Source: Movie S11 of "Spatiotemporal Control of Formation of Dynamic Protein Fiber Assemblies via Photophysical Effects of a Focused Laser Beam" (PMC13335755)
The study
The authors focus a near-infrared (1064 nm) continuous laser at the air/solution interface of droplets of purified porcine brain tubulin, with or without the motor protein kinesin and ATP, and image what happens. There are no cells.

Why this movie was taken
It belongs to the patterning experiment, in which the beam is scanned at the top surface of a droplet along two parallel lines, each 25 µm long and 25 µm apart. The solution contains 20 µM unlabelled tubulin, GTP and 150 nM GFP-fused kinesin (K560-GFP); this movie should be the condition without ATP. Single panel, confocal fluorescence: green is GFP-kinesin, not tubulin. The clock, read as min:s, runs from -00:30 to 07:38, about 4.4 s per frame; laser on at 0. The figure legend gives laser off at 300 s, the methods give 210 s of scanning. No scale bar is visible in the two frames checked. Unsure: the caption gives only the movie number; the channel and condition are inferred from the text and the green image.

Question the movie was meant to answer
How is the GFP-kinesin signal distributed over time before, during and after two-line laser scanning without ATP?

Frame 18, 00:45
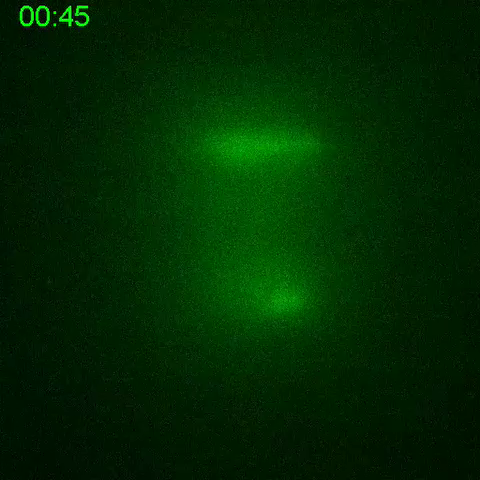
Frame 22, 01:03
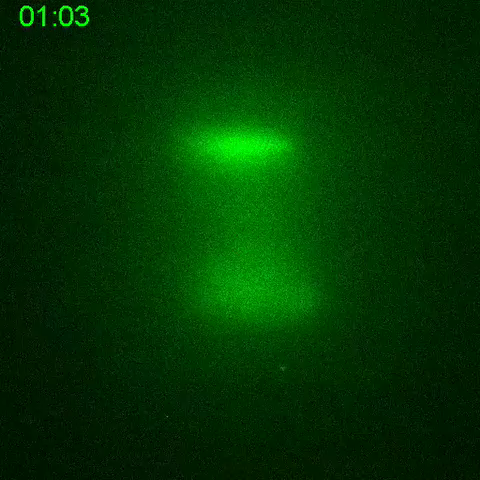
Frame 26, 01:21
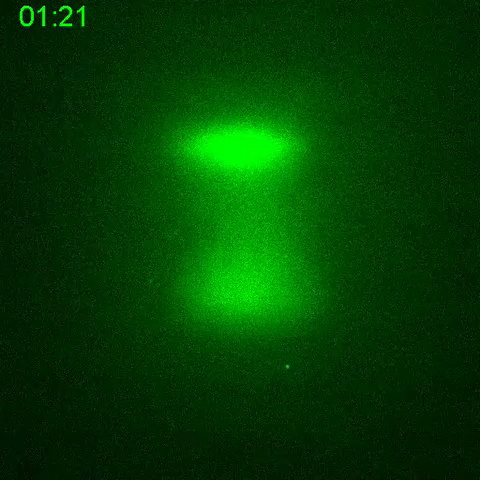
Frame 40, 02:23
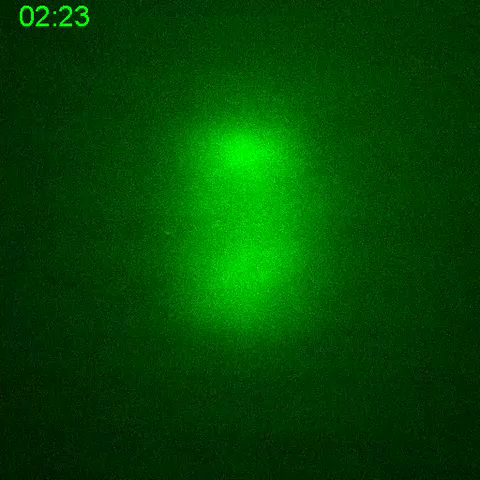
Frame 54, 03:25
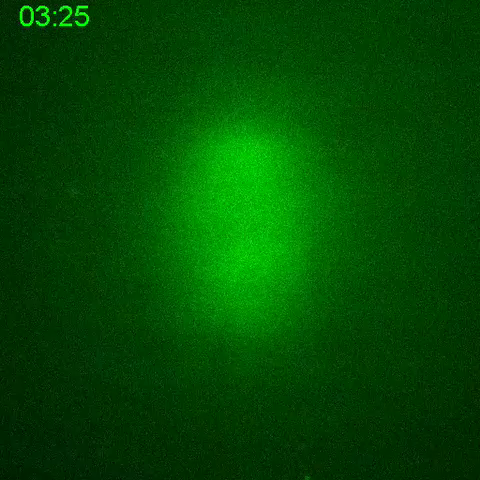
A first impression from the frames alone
Kinesin expected to grip microtubules without ATP never outlines the filaments. Seen: GFP shows a band, a cloud and a haze, but no filament at any time. The notes on the companion transmitted-light recording describe filaments fanning from both lines until 07:38. Established knowledge: without nucleotide, kinesin-1 binds microtubules tightly, so filaments should be decorated. Inference: GTP in the droplet may release the motor, so this condition may not be true rigor. Motor might also be spread too thinly over a large polymer mass, partly damaged by heating, or lie in a different plane from the filaments. The filaments have not been shown directly to be microtubules with accessible kinesin sites.

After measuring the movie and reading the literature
Kinesin glow without fibre outlines in one movie
In this one recording without ATP the green kinesin motor makes only a blur and never traces the fibres seen in transmitted light, whereas one other movie of the paper, made in a different set-up, shows the motor outlining fibres without ATP, and the data do not settle why the two differ.

The observation holds in the one two-line movie without ATP. The transmission recording of the same run shows fibres fanning from both lines to the end. GFP-kinesin shows bands, a cloud and a fading haze. Averaging and filtering show no fibres in the fans, and GFP texture there does not match the transmission fibres at any time (r within 0.05 of zero). An artificial fibre pattern of 0.5% of local brightness would have been found, but the same match fails on the obvious glowing bundle of S13, so this is not an absolute bound.

Does this say that kinesin fails to grip? One movie speaks against that as a general statement. In S8, also without ATP, motor clearly outlines radial fibres at 18 times lower concentration with the same tubulin and, as listed, the same GTP. No-ATP movies are thus split, 1 of 2. The ATP-free buffer is not written out, and S8 differs in geometry, optics and motor concentration, so it shows that decoration without ATP is possible, not that it happened here. Both two-line movies (0 of 2) lack fine-fibre outlines, one of them with ATP, so the blank follows the set-up at least as much as the nucleotide.

I first favoured an out-of-focus explanation. My last test went partly against it: specks in the lower fan are sharp in GFP and in register with transmission in frames 23-34. GFP was in focus there while fibres were already present. After laser-off no specks are found, so focus then is unknown. The dark transmission core also clears within one frame, whereas the GFP glow fades over about 25 s, so they are not the same object.

What remains is that motor on the fine fibres was too faint to see against a strong glow, about 50%, or that motor really was scarce on outer fibres, about 20%; after laser-off the lower fan is only 4-8 grey levels above the far corner. GTP release, dilution and damage are less likely. None is tested directly.

The blank is printed in Fig. 5a without comment, and the contrasting result in Fig. 4a. What is left as new is that uncommented mismatch. A GFP z-stack of the two-line pattern after laser-off with labelled tubulin, at matched motor concentration, would decide. Interest is low.

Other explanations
1. Motor truly scarce on the outer fibres because it is held in or near the heated core: about 20%. For: in-register modulation in the fans under about 0.5%; GFP in focus early; lower fan only 4-8 grey levels above far background after laser-off. Against: no direct measure of binding; haze could hide a uniform coat, and closely packed fibres need not give contrast.
2. Too little motor for the polymer mass: about 10%, overlaps with 1. 150 nM to 20 uM tubulin is 1:133; S8 at about 1:2,400 is outlined, so shortage alone is not enough.
3. GTP keeps the motor from rigor: about 10%. 1 mM GTP is present; kinesin using GTP poorly is established knowledge that my searches did not confirm. Against: S8, if its no-ATP buffer kept the listed GTP (not written out separately).
4. Motor bleached or heat-damaged: about 7%. Glow declines from about frame 49 under repeated imaging. Against: decoration survives about 0.8 W in Fig. 4 against 300 mW here, though line scanning for longer is not equivalent.
5. Fibres lack kinesin sites or are not microtubules: about 3%. TEM of single-point aggregates shows microtubules; not done for the two-line pattern.
Separate issues: early bright spots jump along the lines, so some glow may be excited by the trapping beam, untested. Authors adjusted background and contrast and FFT-filtered fringes; loss of faint texture cannot be excluded.

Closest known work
PMC13335755 (opened) is nearest: Fig. 5a prints the blank, Fig. 4a/S8 shows the same motor on fibres without ATP. Same motor, tubulin concentration, laser-formed fibres; differs in side irradiation, single point, 8.4 nM motor, optics, length. What is left as new: only the uncommented mismatch between Fig. 5a and Fig. 4a, unexplained.
PMC4358365 (opened): nucleotide-free kinesin-1 is strongly bound to its track; supports the expectation. Cryo-EM after apyrase, not a GTP mixture.
PMC13228258, PMC10014072 (search entries only, a check, not opened): motor-microtubule asters, the first with motor density gradients; ATP-driven.
No paper on GTP-only kinesin on laser-formed fibres surfaced; a limited search.

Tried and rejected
Withdrawn after the final check: that no in-focus GFP plane existed (specks are sharp and in register in frames 23-34); that the transmission core and GFP glow vanish together (core clears in one frame, glow over about 25 s); and that S11 channels may be out of register. I therefore lowered the imaging explanation from 75% to 50% and dropped the verdict 'artefact'.
First GFP/transmission correlation of about 0.2 in the centre fell to 0.12-0.17 after removing horizontal fringes; not accepted as decoration.
The GFP/transmission match failed as a positive control on the S13 bundle (zero-shift r -0.11 to 0.18) although S13 specks are nearly in register (median offset -1,1 px). So the template test can miss real decoration whose transmission shadow is displaced, a weakness of the bound.
S13 fan split-half values (0.4-0.9) reflect compression blocks.
Split-half r in S7 is 0.05 or less although fibres are visible, and S8 pairs vary from below 0 to 0.86 as frames shift, so the metric misses faint, noisy or moving fibres.

